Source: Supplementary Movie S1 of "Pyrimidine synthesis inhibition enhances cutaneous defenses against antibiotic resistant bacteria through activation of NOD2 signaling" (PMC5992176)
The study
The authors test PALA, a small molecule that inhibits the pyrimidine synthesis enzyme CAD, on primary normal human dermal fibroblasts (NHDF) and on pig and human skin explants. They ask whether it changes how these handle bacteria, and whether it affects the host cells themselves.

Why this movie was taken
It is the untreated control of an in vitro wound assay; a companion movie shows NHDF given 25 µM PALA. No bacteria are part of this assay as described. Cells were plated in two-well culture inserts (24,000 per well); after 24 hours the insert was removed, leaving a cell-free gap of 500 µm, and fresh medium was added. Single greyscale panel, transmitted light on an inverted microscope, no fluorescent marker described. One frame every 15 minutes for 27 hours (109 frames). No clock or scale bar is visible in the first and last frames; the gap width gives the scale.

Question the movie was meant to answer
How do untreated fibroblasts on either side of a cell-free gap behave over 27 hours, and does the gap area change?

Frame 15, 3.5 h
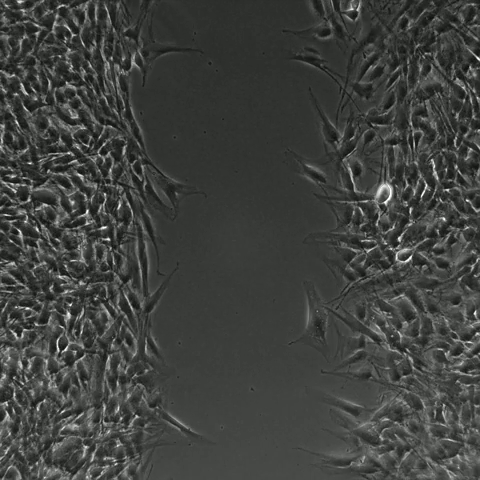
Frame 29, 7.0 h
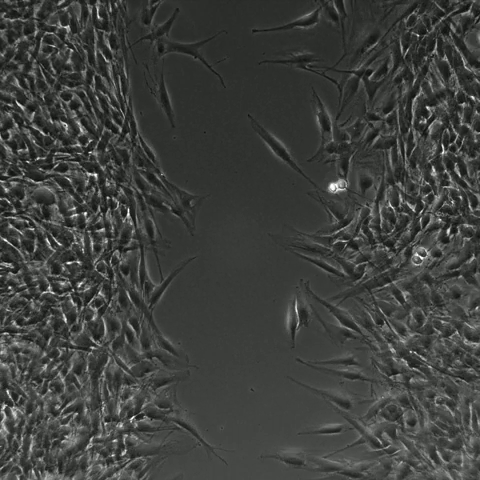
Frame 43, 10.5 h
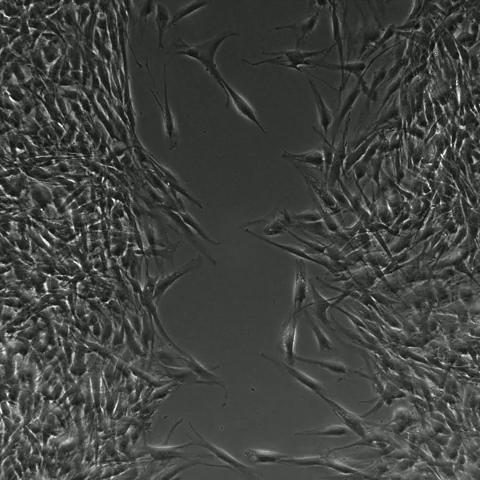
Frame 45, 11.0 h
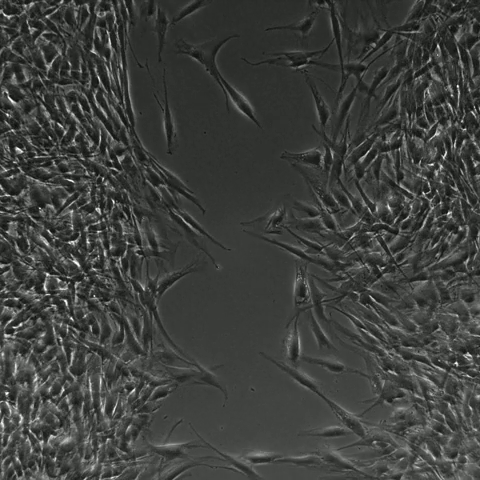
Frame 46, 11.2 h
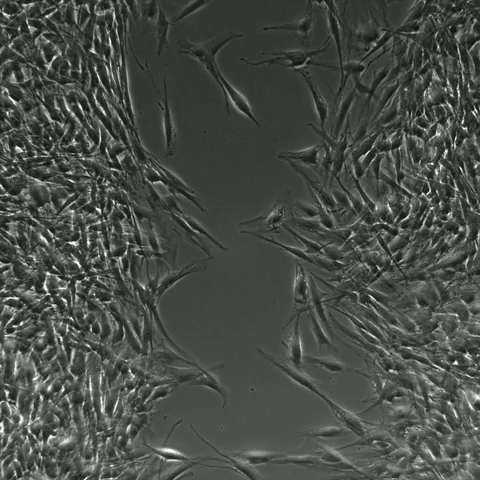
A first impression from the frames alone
Opposing fronts tilt with the same handedness before they meet, which could mean a chiral bias. Seen: many left leaders and the left stream veer down as they advance right (1.5-10.5 h). Several right-hand leaders, including the upper spindle and the lower-right leader, point up as they advance left (from about 5 h). Each front therefore deviates clockwise from the gap normal, and both share one diagonal axis hours before the first bridge contact at about 14.2 h. The notes attribute the shared axis to contact guidance at the junction, but guidance by contact cannot explain a tilt that exists before contact. There are exceptions: the fan-shaped left cell reaches upward, and the top leaders run nearly straight across. Established: some cultured cells, including fibroblasts on patterned substrates, show actin-dependent handed alignment. Inference: an intrinsic chiral bias facing two opposite borders would predict antiparallel tilts like these. A scratch in the dish, a tilted insert or chance would also give one axis.

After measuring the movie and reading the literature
Wound edges lean one way; handedness unproven
In one untreated movie, skin cells crawling into a gap from both sides lean along the same diagonal before they touch, but in the companion movie only one of the two sides does, so an inbuilt left-right preference is possible but not shown.

When the insert is lifted, fibroblasts at each side first lie along the border, then leave it as spindles. The first reader noticed that in the untreated movie cells from the left veer down while cells from the right veer up, so both fronts share one diagonal before meeting, and suggested inbuilt handedness.

What would be needed first: the same handedness at every front in replicate wells, rotated dishes, known image mirroring, and an actin perturbation. The first came out against the idea at one of four fronts; the others cannot be done with these files.

The shared diagonal itself is there in this movie. At 5 h, 12 of 14 cells or clusters in the gap tilt to the right hand of a cell heading in. The right front is tilted steadily (s about 0.3, intervals excluding zero); the left is less secure, its interval touching zero at 7-9 h. Motion before contact agrees on both sides. Stage drift and the lean of the gap do not produce this. One detail is wrong: the fronts first touch at 10.0 h, not 14.2 h. The tilt at 5-9 h is still earlier, so contact between fronts cannot be its origin.

In the companion PALA movie only 8 of 14 cells or clusters tilt that way at 5 h. Its left front matches (0.36 [0.22, 0.48]), but its right front has no net tilt (0.04 [-0.17, 0.28]) and its leaders drift the opposite-handed way before contact (-0.67 [-1.27, -0.02] px/frame). A third field, in Fig 2c, has streams along both diagonals at 27 h.

I favour chance or local conditions at each front, about 65%. This is an inference and is not clean: within S1, neighbouring rows are not correlated once the mean is removed, so I cannot point to a few coherent streams, and the chance probability ranges from 0.0004 to 0.05 depending on how correlated neighbours are, before allowing for choosing the pattern after viewing. Weak chirality stays at about 22%: three of four fronts lean alike, and chiral border behaviour is known for patterned fibroblasts and for mesenchymal cells leaving patterned edges. Yet human fibroblasts in rectangles prefer the opposite diagonal, unless this movie is mirrored.

The source paper plots only wound closure. What remains new is a small signed-tilt measurement on four fronts, of a known kind and under-replicated; the authors' remaining wells could settle whether it repeats.

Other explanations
1. Intrinsic chirality at a free edge (about 22%). For: 3 of 4 fronts tilt the same handed way (0.27, 0.31, 0.36, 0.04; t-test p=0.04, n=4, post hoc); 3 of 4 fronts drift right-handed before contact. Against: S2 right drifts left-handed (four-front velocity p=0.56); the third field is mixed; image mirroring unknown. Published directions disagree: clockwise fibroblasts on rings would match S1 if unmirrored (inference); human foreskin fibroblasts prefer the И diagonal, opposite to "" (inference). S2 cells had PALA, so S2 is not a pure replicate.

2. A lab-fixed axis from plate, insert, scratch or flow (about 10%). For: one axis in S1; S2 leaders on both sides drift down the image. Against: S1 leaders on the two sides drift in opposite image directions, which flow or stage drift would not give; no scratch visible. Invisible grooves, which give an axis, are not excluded.

3. Measurement artefact (about 3%): tilted edges change s by at most about 0.05 from frame 13 on and stage drift is small.

4. Contact guidance between the fronts: excluded as the origin at 5-9 h, because first contact is 10.0 h; may strengthen the axis later (untested).

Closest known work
Nearest: PMC7449703 (opened), a review. Fibroblasts are listed as clockwise on rings, with chiral migration at borders; it describes Chen et al. 2012, where vascular mesenchymal cells align with bias at an adhesive/non-adhesive interface and in long culture migrate into the empty stripe along that axis. Same: one-handed oblique entry into empty space from an edge. Differs: micropatterns, other cells, replicated statistics. The Chen paper itself was not opened.
PMC9922260 (opened): human foreskin fibroblasts in 300×600 µm rectangles prefer the И over the N diagonal seen from above, with formin/actin dependence. Same: human skin fibroblasts, collective oblique alignment. Differs: closed confluent islands at 48 h, and the opposite diagonal unless this movie is mirrored.
PMC6190404 (opened): chiral orientation of myoblasts on stripes needs a rigid substrate. Differs: no gap invasion.
Left as new: only a signed-tilt measurement in an unpatterned insert gap of dermal fibroblasts, on four fronts, with inconsistent result. My searches found no report of that.

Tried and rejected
Edge detection failed in a check (fits of 0 and 479), so it measured half-images and is discarded. A check returned nothing and was rerun as checks. Edge-lean artefact tested and rejected. Inheritance from monolayer orientation: no detectable positive correlation (weak, n=8 rows). Border streaming behind the edge is inconsistent: S1 right +0.27, S1 left -0.10 [-0.19,-0.02] (opposite to its leaders), S2 about 0. The uncentred row similarity is inflated by a non-zero mean; the centred version removes support for row-to-row streams in S1. Velocities are optical flow (synthetic shift recovered; S2 right confirmed by eye), not single-cell tracks; rows with few cells are noisy.

